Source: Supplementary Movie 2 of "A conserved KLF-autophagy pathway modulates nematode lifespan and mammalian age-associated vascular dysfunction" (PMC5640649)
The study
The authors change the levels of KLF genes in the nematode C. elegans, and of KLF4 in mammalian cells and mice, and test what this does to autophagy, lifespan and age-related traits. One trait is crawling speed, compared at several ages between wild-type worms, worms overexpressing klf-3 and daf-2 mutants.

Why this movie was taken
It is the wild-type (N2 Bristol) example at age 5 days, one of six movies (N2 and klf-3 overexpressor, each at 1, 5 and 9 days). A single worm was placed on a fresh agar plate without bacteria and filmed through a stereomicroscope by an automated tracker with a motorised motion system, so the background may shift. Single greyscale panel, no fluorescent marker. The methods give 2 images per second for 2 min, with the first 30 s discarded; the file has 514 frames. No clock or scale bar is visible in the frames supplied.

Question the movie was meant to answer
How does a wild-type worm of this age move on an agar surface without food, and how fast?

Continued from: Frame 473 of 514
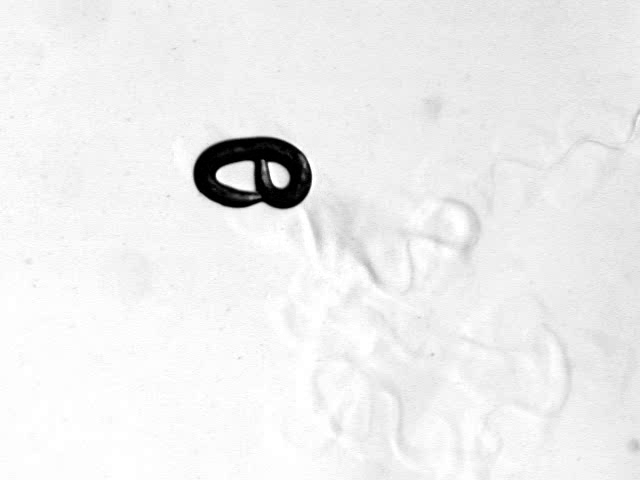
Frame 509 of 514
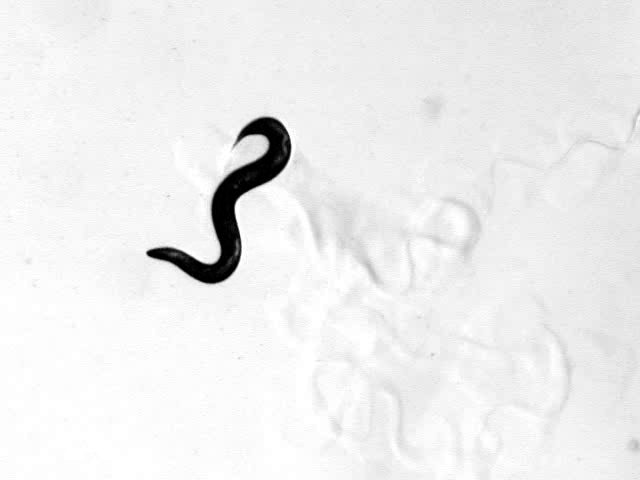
The worm breaks out of its second coil and resumes forward crawling onto unmarked agar. The head counter-bends within about 1.5 s, sliding along the inner wall of the ring, passes the tail by 3 s and forms an opposite-side hook by 4.5 s. It then crosses to the omega side and releases that bend without another full turn. Alternating drive has therefore probably replaced the prolonged ventral drive. Because the counter-bend starts inside the closed ring, contact does not necessarily block it, although the body wall may guide the head out.

The body axis ends roughly a right angle from its heading before this coil, toward the side opposite the loop. Both coils have thus over-turned, ending on the other side from the two simpler omegas, as delta turns do in other work; deeper bending on one side can steer the worm both ways.

The hook becomes a mid-body wave while the old loop tightens, slips by roughly a body width and opens over the last 3 s as the tail separates. The last head bend lasts only about 3 s, so slow rhythm is not a fixed muscle limit. Repeated deep turning limits net travel strongly, but one worm cannot separate food search from ageing.

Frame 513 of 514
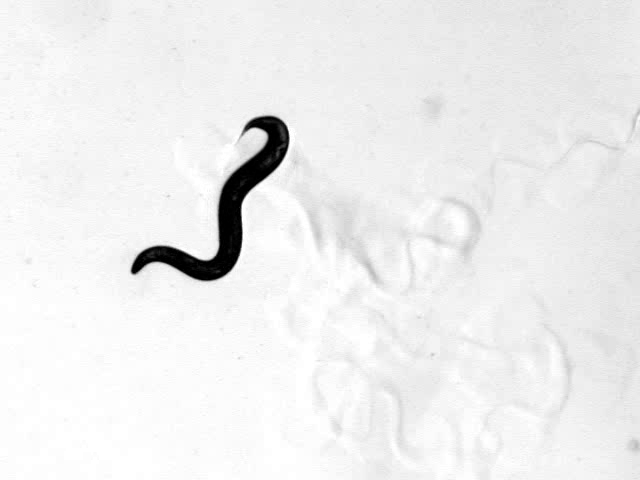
The worm keeps crawling forward, and its head starts the next bend toward the side opposite the omega turns. Over about 1 s the tip goes from pointing nearly straight ahead to angling clearly across the line of the neck. Drive has probably passed to the opposing, likely dorsal, head muscles, so the alternation regained after the second coil continues.

The omega-side bend just behind the neck holds almost in place on the agar as the body slides through it. The opposite bend in the mid-body opens slightly, shifting sideways by about a third of a body width. The tail advances only about 3–4% of a body length, and the head's somewhat larger displacement is partly a sideways swing, so 1 s is too short to give a speed.

The recording is about to end with this worm on unmarked agar and wave propagation intact. Whether a sustained run or another turn follows cannot be known.

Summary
The worm crawls by alternately contracting opposing body-wall muscle bands. Head bends pass tailward, and the body slides through them. It starts strongly looped, probably finishing a turn, and crawls out by about 7 s (about four file frames per second assumed). It then mixes short forward stretches with four deep self-touching turns, all bent toward one, likely ventral, side: about 8–22 s, 33–44 s, 65–78 s and 102–118 s. The first two are omega turns that leave it facing the loop's own side, by roughly a right angle. The last two become coils around its own tail and over-turn, leaving it facing roughly 130–140° and 90° to the opposite side, like the "delta" turns described in other work (PMC5030097). Between turns, opposing head bends alternate, usually every 4–6 s, and the waves become regular (49–65 s and 78–102 s). It leaves the second coil at 118–127 s, ending on unmarked agar with wave propagation intact. Prolonged head-muscle drive probably produces the turns; SMD and RIV neurons, tied in other work to turn depth and ventral bias (PMC5030097), are candidates, but nothing here reports their activity.

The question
Partly answered. The worm moves by deep, slow forward undulation, interrupted by omega and coiling turns, with no reversal seen through the whole file. In regular stretches the tail advances a quarter to a third of a body length in 5–6 s (frames 195–217), roughly 0.05 body lengths per second. The first two turns stall the tail; during the two coils the tail keeps moving but the body centre shifts less than a tenth of a body length. Net displacement, corrected for stage movement, is about 1.25 body lengths.

Seconds are provisional. All 514 images differ, so the file is not duplicated pairs: 2 min implies about four images per second, whereas a literal two per second would double every duration and halve every speed. At four per second and a length of 1–1.2 mm, the regular-stretch speed is 50–60 µm/s. Independently of the clock, the study's day-1 wild-type worm completes a wave in about 15 file frames, against about 35–50 here, and typically moves about half a body length per 20 frames, against at most about a fifth for this worm's body centre in the regular stretch measured. If both files share one frame rate, this worm is several times slower. That is one worm per age, without a scale bar, so it cannot establish an effect of age or klf-3.

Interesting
1. All four deep turns bend to the same side and none follows a reversal, although the opposite side also bends deeply; yet the two omegas and the two coils send the worm opposite ways. One-sided turning drive of graded depth may steer both ways. I am confident of the side and the headings, but less sure that the coils are true delta turns, because the head rounds the tail rather than crossing the body. Vulva position and SMD/RIV calcium imaging across ages would test it.

2. Two turns become prolonged coils. Head drive may persist or renew, or self-contact may block the counter-bend; the second escape began inside a closed ring, so contact is not always decisive. Confidence in the cause is low. Worms with impaired touch sensing, and ablation of head motor neurons, could separate these.

3. Tail progress is uneven: in two half-cycles it advances early, then lags as the anterior extends, sometimes without contact or a kinked whip; the next half-cycle shows only creeping. Stride-linked slip or drag is possible, with low confidence. Midline tracking on agars of different stiffness and wetness, with muscle calcium imaging, could distinguish mechanics from weak posterior drive.

